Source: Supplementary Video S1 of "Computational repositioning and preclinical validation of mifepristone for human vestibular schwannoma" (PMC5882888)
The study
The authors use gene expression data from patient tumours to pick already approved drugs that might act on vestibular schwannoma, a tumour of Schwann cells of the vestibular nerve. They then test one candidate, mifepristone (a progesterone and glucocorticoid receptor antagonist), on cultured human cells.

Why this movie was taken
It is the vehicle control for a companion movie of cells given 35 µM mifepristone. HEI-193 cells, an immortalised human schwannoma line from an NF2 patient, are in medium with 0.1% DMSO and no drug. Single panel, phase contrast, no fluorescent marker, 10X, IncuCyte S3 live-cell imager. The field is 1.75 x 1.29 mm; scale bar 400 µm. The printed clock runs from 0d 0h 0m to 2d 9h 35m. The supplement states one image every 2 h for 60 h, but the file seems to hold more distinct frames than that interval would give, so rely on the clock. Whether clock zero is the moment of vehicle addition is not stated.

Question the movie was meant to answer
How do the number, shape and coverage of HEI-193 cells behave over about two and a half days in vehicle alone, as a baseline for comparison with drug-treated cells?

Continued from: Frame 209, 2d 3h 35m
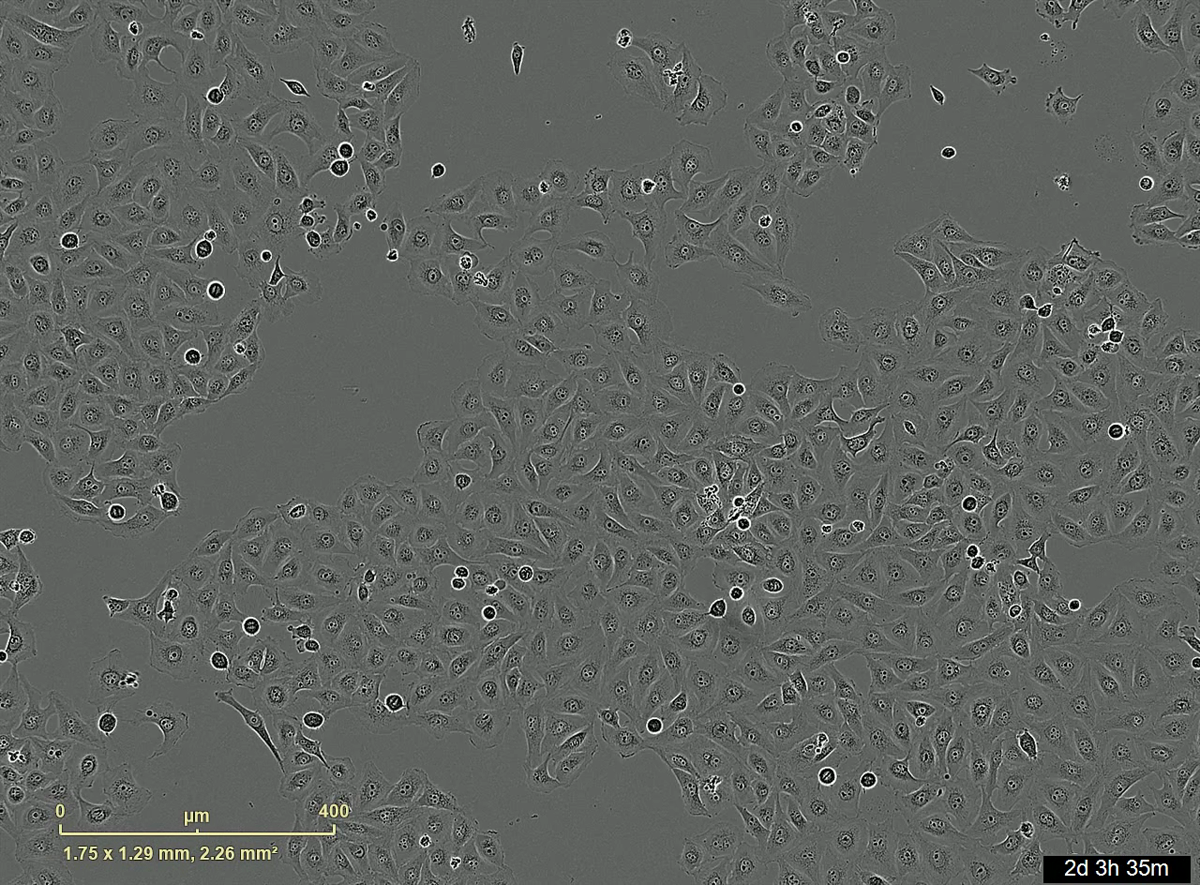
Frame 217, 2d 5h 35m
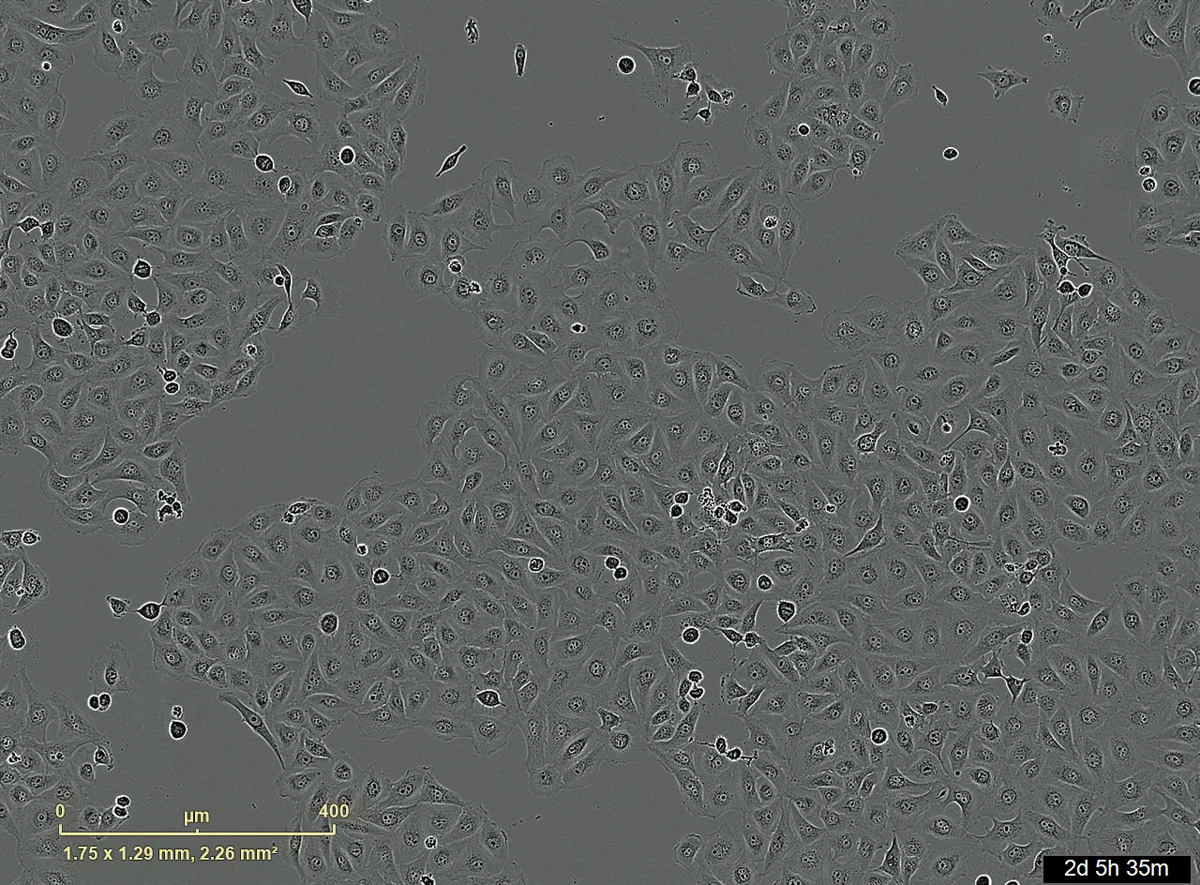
The HEI-193 sheet is dividing so actively that rounding cells briefly uncover substrate, although overall coverage still rises slightly. Flat cells have replaced two large spheres in the lower right of the sheet, at least one of which held a central bar at 2d 3h 35m, supporting completed mitosis. New spheres in the left-hand sheet and central island show that rounding continues amid crowding.

Flattening also brings fronts together: spread cells replace the chain of round cells at the left-hand sheet's edge, which now nearly meets the upper-central colony. Inside the right-hand sheet, a small gap is crossed by flat cells.

A ragged bare area opens in the lower sheet. A chain of four small round cells, probably two fresh sister pairs, a shield-shaped sphere and compact cells with beaded strands border it, so neighbours dividing together and loosening their grip explain it better than death or lasting withdrawal. The isolated upper group tells the same story: four flat cells are now one sphere, one flat cell and four small compact ones, with dots over the vacated footprint.

The island's ragged patch persists among compact cells, so it is not closed over. A lone round cell near the upper gap is replaced by a spindle, so some lingering spheres remain viable.

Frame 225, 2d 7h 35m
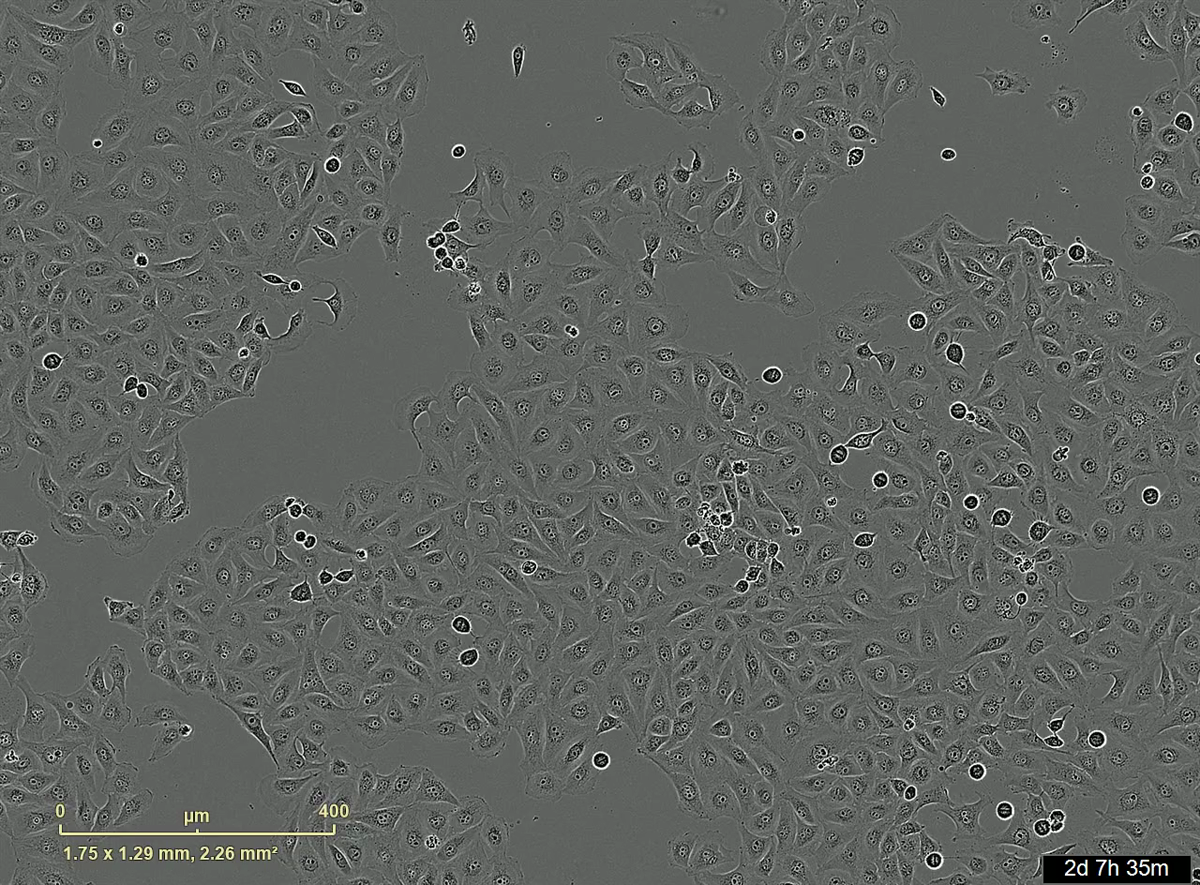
The HEI-193 sheet has closed over the gap left by its dividing cells while another, larger cohort enters mitosis. Flat cells now cover nearly all of the ragged bare area in the lower sheet, many of them small and closely packed, as new daughters would be. The isolated upper group, four cells at 2d 3h 35m, is now seven spread cells in a broad, thin-edged cluster. Dividing cells thus gave up adhesion only briefly and regained it within 2 h, perhaps helped by neighbours moving in. Beside the former gap, a shield-shaped cell with a central bar has also given way to flat tissue, fitting completed mitosis.

Many large spheres now stand among flat cells in the right-hand sheet, several with a dense bar that is probably metaphase chromosomes. Dense contact therefore still does not stop cycling, consistent with weak merlin and disabled Rb.

Where the upper-central colony nearly met the left-hand sheet, edge cells have rounded into a cluster, so that bridge remains unfinished. The recently formed spindle nearby is replaced by a sphere, while the island's granular patch persists as probable death.

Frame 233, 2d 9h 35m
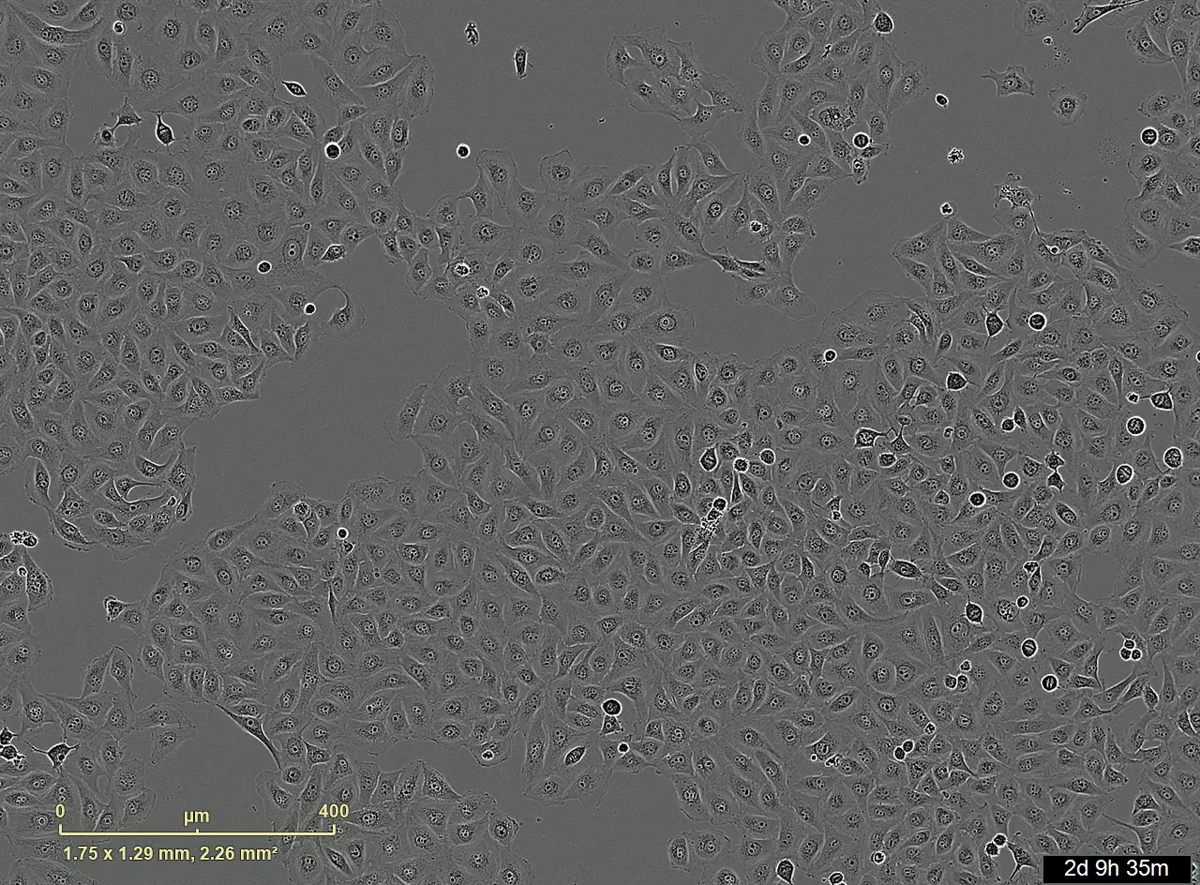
The HEI-193 cells have converted most of the last mitotic cohort into flat tissue, and the unfinished bridge is now complete. The rounded cluster beside the upper-central colony has given way to spread cells that join it to the left-hand sheet, probably through post-mitotic re-adhesion plus migration. Along the island's left side, round groups are likewise flat.

In the right-hand sheet, most large spheres have been replaced by small, closely packed cells, while new spheres, several with one or two dense bars, stand among them. So at the end of the record, close contact has still not halted division, as weak merlin and disabled Rb would allow.

Death persists: a smooth round cell in the upper-right gap becomes a blebbed knot, probably apoptotic. The island's granular patch has shrunk as compact cells around it flatten, so some of that area was living, respreading cells.

The vehicle baseline is therefore net growth with low, continuing loss: covered area has gone from about a fifth of the field to about four-fifths, with the widest gap still open.

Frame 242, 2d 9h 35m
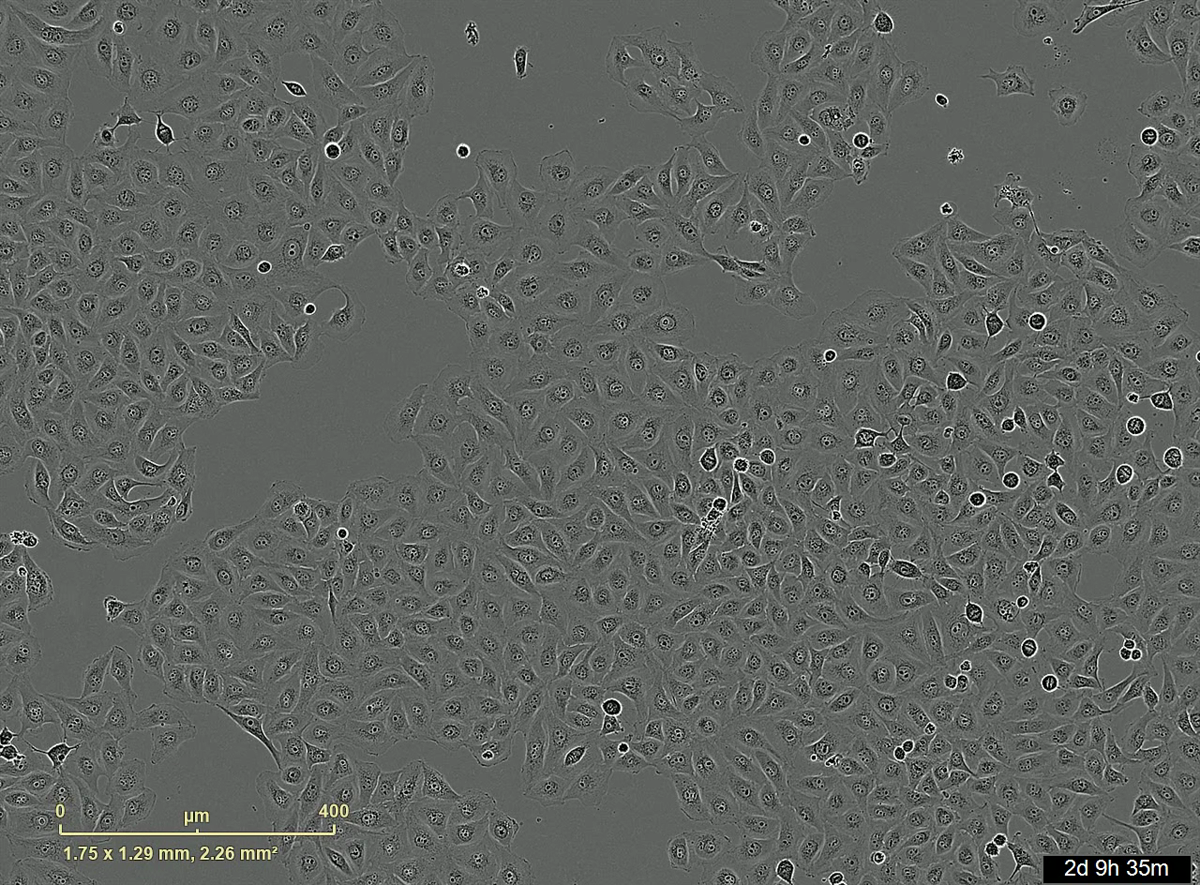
The HEI-193 cells show no change here, because the clock stays at 2d 9h 35m and this is the same final image held. The stillness therefore says nothing about arrest, contact inhibition or quiescence, and the vehicle baseline stands as already described.

The held image does allow staging of the last rounded cells. Three spheres in the right-hand sheet hold dense bars, probably condensed chromosomes: one has a single bar, as at metaphase, and at least one has two parallel bars, which fits sister chromatids separating in anaphase. If so, cells surrounded by neighbours are not only rounding up but also getting past the spindle checkpoint, so division was still under way when the record ended. Without a DNA marker this staging is probable rather than proven, and the fate of these last mitotic cells is not recorded.

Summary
HEI-193 cells gain ground in a repeating cycle: they grip the dish, flatten, round up to divide, then re-spread as daughters that crawl outward. From 0d 0h to 8h the sparse population mainly attached and spread, but division was already under way: by 2h two formerly flat cells were spheres with probable metaphase plates, and by 4h each was two flat cells. Daughters often re-flattened within one 2h interval and stayed nearby, so islands grew locally and began bridging by 1d 2h. One isolated colony went from four cells to eight at 14-18h and rounded again from about 1d 8h, a cycle of roughly 17h. Colonies fused between about 1d 21h and 2d 2h, and the left-hand sheet joined the upper-central colony by 2d 9h 35m. A few cells blebbed and fragmented, probably by apoptosis, but division outpaced loss. HEI-193 merlin is attenuated rather than absent (PMC3379978); Rac-driven protrusion, weak merlin restraint and E7-disabled Rb are plausible drivers that unlabelled phase contrast cannot test.

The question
In vehicle, coverage rises from about 20% of the field (0d 0h 0m) through about 30% (0d 18h) and 50% (1d 11h 35m) to about 80% (2d 9h 35m), with the widest gap still open. The central quarter goes from roughly 75 to 275 cells, an apparent doubling time near 31h; the fastest colony cycles in about 17h, so other cells must divide more slowly, arrest or die. Shape shifts from mixed round, spindle and polygonal cells to mostly flat, closely set polygons, with transient mitotic spheres. The companion mifepristone field, measured the same way, stays near 20-24% and its cells lengthen. The movie answers clearly in direction; these are estimates from single fields without replicates or a death marker, cells can cross the borders, and a DMSO effect cannot be excluded without untreated cells.

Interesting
Division continues under contact: to the last image, spheres with probable metaphase bars stand among flat neighbours. I am confident of division but not that contact inhibition is lost. Cells within the sheet still occupy about 1,900 µm² each and their packing rose only slightly over the last 14h, so most gain went into new coverage. In Nf2-null mouse Schwann cells, loss of contact inhibition was shown by foci (PMC6756068), for which this record is too short. Restore merlin, image a cell-cycle reporter and YAP, and record past confluence.

Prolonged blebbing can be reversible. One spindle shortened and blebbed at 12-14h, stayed a blebbed knot for about 22h, then became a sphere and a flat, single cell by 1d 17h 35m. Failed mitosis, stalled adhesion or recovery from apoptosis are all possible. A caspase reporter and a DNA label would separate them; shape alone could overcount death, in drug-treated cells too. A few isolated spindles and compact cells near the upper edge also barely change for many hours and could be arrested or dead but attached.

A granular patch in the central island appears by about 1d 21h 35m, where cells had been flat at 1d 15h 35m, and persists to the end, shrinking as neighbours close in. It is probably dying cells, perhaps slowly engulfed, though some of the area held living cells. A caspase reporter plus pH-sensitive labelling of dead cells would distinguish engulfment from shedding.

